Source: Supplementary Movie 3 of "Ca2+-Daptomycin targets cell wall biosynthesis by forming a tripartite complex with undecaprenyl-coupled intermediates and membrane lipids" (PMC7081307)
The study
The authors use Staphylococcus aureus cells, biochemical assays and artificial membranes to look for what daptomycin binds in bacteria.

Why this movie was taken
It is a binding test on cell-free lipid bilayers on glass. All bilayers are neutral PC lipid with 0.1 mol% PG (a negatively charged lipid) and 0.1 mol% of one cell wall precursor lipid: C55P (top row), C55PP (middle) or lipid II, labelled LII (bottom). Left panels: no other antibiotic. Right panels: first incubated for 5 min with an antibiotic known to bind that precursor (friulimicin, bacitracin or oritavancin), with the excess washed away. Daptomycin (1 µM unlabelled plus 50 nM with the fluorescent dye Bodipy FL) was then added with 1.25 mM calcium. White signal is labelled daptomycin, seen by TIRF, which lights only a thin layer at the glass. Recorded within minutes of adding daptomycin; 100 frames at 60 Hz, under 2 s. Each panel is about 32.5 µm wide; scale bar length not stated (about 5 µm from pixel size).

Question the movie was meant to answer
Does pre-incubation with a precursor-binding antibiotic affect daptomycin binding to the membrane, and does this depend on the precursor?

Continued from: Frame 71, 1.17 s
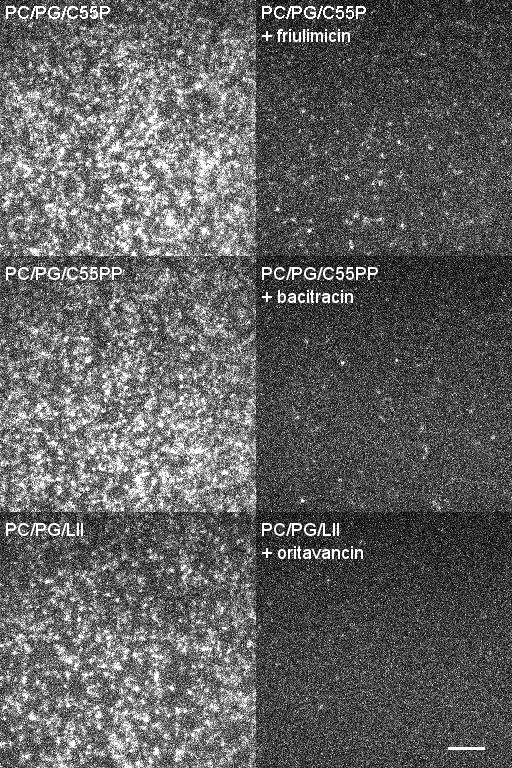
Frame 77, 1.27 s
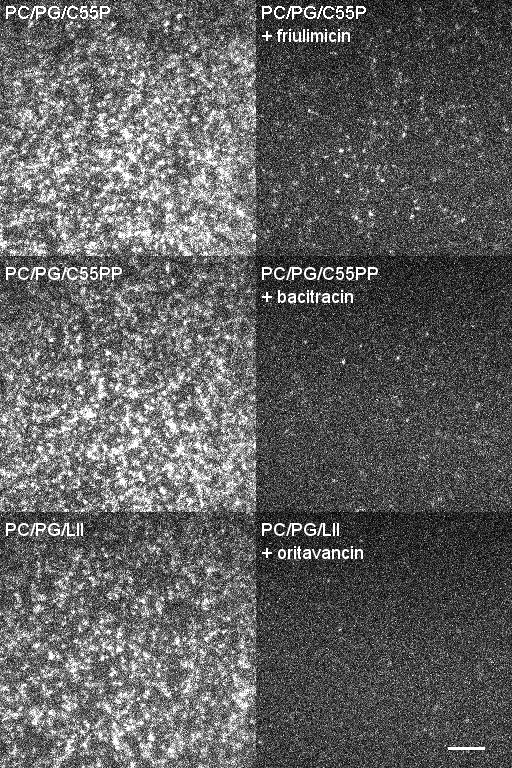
Daptomycin keeps the same bound state for another 100 ms: the untreated bilayers stay dense and remix, and none of the treated ones fills in. No lasting gap opens in the layer on C55P.

On bacitracin-treated C55PP, the three daptomycin spots present since the start remain: one motionless, the others shifting by about 0.1 and 0.5 µm. A new spot switches on within one frame near the beginning, dims once, and keeps exactly one position to the end, and the newcomer of the last interval also stays put. These arrivals are far too still for the mobile layer, in which a molecule would wander about 1.4 µm, so they are probably caught at defects or on glass. New ones keep appearing while others vanish, and the total does not rise.

After friulimicin, the broad patch persists while neighbouring spots line up for two or three frames and then separate. On oritavancin-treated lipid II, one faint spot stays at nearly the same position through the interval, perhaps at a defect, while others move or show only briefly. Coverage remains almost nil.

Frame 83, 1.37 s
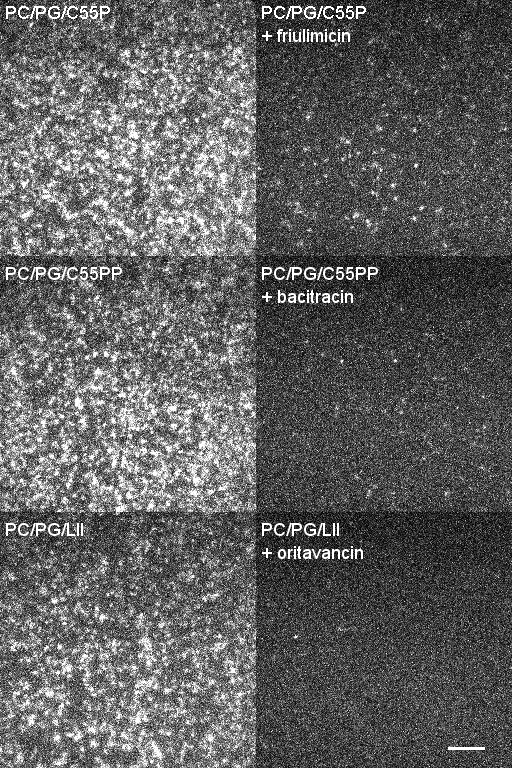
Daptomycin keeps the same bound state for another 100 ms: the untreated bilayers stay dense and remix, and none of the treated ones fills in. On untreated C55P, short bright strands of daptomycin show for a single frame, one midway and another at the end, so they look like chance alignments of mobile molecules, not assembled fibres.

On oritavancin-treated lipid II, a bright daptomycin spot appears within one frame at about the middle and stays within 0.1–0.2 µm to the end. In that 50 ms a molecule moving as in the untreated layers would cover about 1 µm, so this one is probably held, perhaps at a defect or on glass. Coverage is still almost nil.

On bacitracin-treated C55PP, the three original spots remain, one having shifted by about 0.5 µm, one by about 0.3 µm and the third not at all. Two later arrivals also hold their positions. After friulimicin, the broad patch keeps its daptomycin and one isolated spot stays fixed, while many neighbours turn over, again suggesting a few retaining sites among otherwise mobile or exchanging daptomycin.

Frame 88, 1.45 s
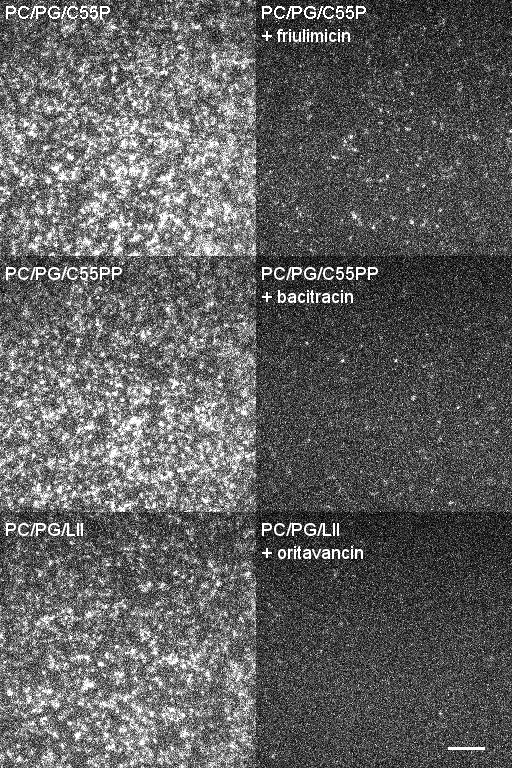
Daptomycin keeps the same bound state for another 80 ms: the untreated bilayers stay dense and remix, and none of the treated ones fills in.

On oritavancin-treated lipid II, the daptomycin spot that appeared in the last interval stays within about 0.2 µm for roughly three more frames and is then gone. Over about 100 ms in all, a molecule moving as in the untreated layers would cover some 1.4 µm, so this one was held, perhaps at a defect or on glass, before release, bleaching or blinking ended the signal. Rare binding on this bilayer therefore includes both mobile and held molecules. A few faint spots remain at the end, some of them long-lived.

On bacitracin-treated C55PP, the three original spots remain, the two creeping ones by less than 0.2 µm, and two fainter arrivals stay exactly where they landed. Immobile, slow and fast daptomycin thus share one bilayer. After friulimicin, daptomycin is still present at the broad patch, if irregularly, while its neighbours turn over, again consistent with a few retaining or revisited sites.

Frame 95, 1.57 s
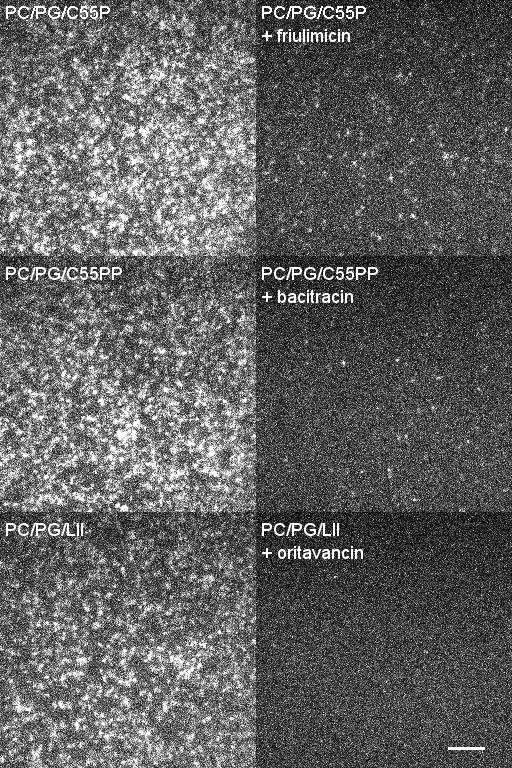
Daptomycin keeps the same bound state for another 117 ms: the untreated bilayers stay dense and remix, and none of the treated ones fills in. On untreated C55PP, a compact bright patch stands out in the final frame, within the range of chance gatherings in so dense a layer.

The main change is after friulimicin. The broad daptomycin patch, occupied since the start, brightens once more and then spreads and fades over the last few frames, until its site looks like the surrounding bilayer. The molecules may have dispersed, been released or bleached; fading in loose steps fits a shared, reversible site better than one fixed particle. A separate spot there stays fixed, and mobile neighbours keep turning over.

On bacitracin-treated C55PP, the two creeping daptomycin spots stay bright and end within about 0.3 µm of where they began, when a molecule in the untreated layers would wander roughly 1.5 µm, and the motionless third remains. Other bright spots come and go. Oritavancin-treated lipid II keeps one faint spot at nearly one position through the interval and shows no accumulation.

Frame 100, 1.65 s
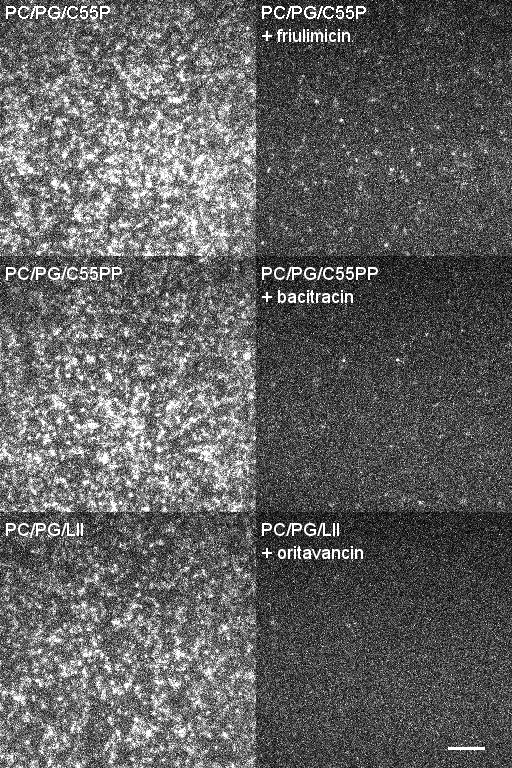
Daptomycin ends the recording in the same bound state: dense, remixing layers on the untreated bilayers and no filling-in of the treated ones. On C55PP, the compact bright patch of the last note loosens back into its surroundings. Across the recording, the untreated signal above background has fallen by about 15%, probably by bleaching.

On bacitracin-treated C55PP, three daptomycin spots have lasted all 1.65 s. One has not moved measurably, so it is probably stuck to glass or a defect. The other two have crept about 0.6 and 0.8 µm, at roughly 0.1 µm²/s, some fifty times more slowly than the untreated layer, so they are probably slow complexes in the membrane. After friulimicin, the broad patch stays empty, while one fixed spot remains. On oritavancin-treated lipid II, a faint spot keeps its place throughout this interval.

Pre-incubation with each ligand goes with sparse daptomycin despite the PG still present, which supports binding through an accessible precursor. The residue is greatest after friulimicin and least after oritavancin, perhaps reflecting how fully each ligand stays bound or how it alters the membrane. Slower displacement and PG masking remain untested here.

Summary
Daptomycin, a calcium-dependent lipopeptide, inserts its fatty tail into membranes; in these mostly neutral bilayers, sparse PG and one wall precursor are its likely partners. Binding was already established at 0.00 s, so its onset was not recorded. Without a competitor, daptomycin densely covered bilayers containing C55P, C55PP or lipid II until 1.65 s, losing about 15% of its signal above background, probably to bleaching. Its fine pattern spread at about 5 µm²/s, which exchange or noise alone would not produce, so most bound daptomycin diffuses laterally. Bright and dim patches faded within tens of milliseconds, without lasting gaps or growing domains.

After pre-incubation, daptomycin stayed sparse: scattered spots after friulimicin, fewer after bacitracin and only a handful after oritavancin. Some were mobile, such as one on oritavancin-treated lipid II that moved at 1–2.5 µm²/s from about 0.4 to 0.87 s. On bacitracin-treated C55PP, three lasted throughout, one motionless and two creeping; a fourth arrived at 0.72 s and vanished abruptly near 1.13 s. After friulimicin, a broad patch held daptomycin from the start, brightened at about 0.75–0.9 s, and emptied near 1.5 s. No treated bilayer filled in.

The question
Yes: pre-incubation with each precursor's ligand goes with far less bound daptomycin, clearly and in every frame from 0.00 to 1.65 s. In the companion movie, untreated bilayers with PG alone or a precursor alone also bind daptomycin only sparsely, so dense binding needs both, and losing access to the precursor would explain the effect. This fits the proposed complex of daptomycin, PG and an undecaprenyl-linked precursor, although one calorimetry study found no lipid II binding (both discussed in PMC12645038).

Dependence on the precursor is answered only partly. All three lose binding, and the residue is friulimicin > bacitracin > oritavancin, but each precursor was paired with a different ligand, so the two effects cannot be separated. Mismatched pairs and checks of treated-membrane integrity are missing. Display saturation also prevents quantitative comparison of the untreated bilayers.

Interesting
First, two daptomycin spots on bacitracin-treated C55PP creep 0.6–0.8 µm in different directions over 1.65 s, at about 0.1 µm²/s, some fifty times more slowly than the untreated layer, while a third beside them does not move, which excludes stage drift. Complexes anchored by several lipids, or molecules dragged by the glass, could do this. Confidence in the slow motion is high, in its cause low. Stepwise bleaching and two-colour lipid tracking would test size and partners.

Second, oritavancin leaves fewer spots in a matched area (about 4) than the companion bilayers with PG alone (about 20) or plain PC (about 6), whereas bacitracin's residue resembles PG alone and friulimicin's exceeds it. Oritavancin may therefore block more than lipid II, for example by masking PG or altering the membrane, which it is reported to permeabilise in bacteria (PMC10975219), while friulimicin may leave some C55P free. Confidence is moderate, because the recordings differ. Oritavancin on PG bilayers without lipid II, ligand titrations and varied wash times would separate these.

Third, the friulimicin patch, about a micrometre across, kept daptomycin for 1.5 s, resolved at times into several spots and then emptied. A pocket of free C55P or a membrane flaw could explain this; the rows of spots beside it are not clearly above chance. Labelled lipid and longer recordings would help.

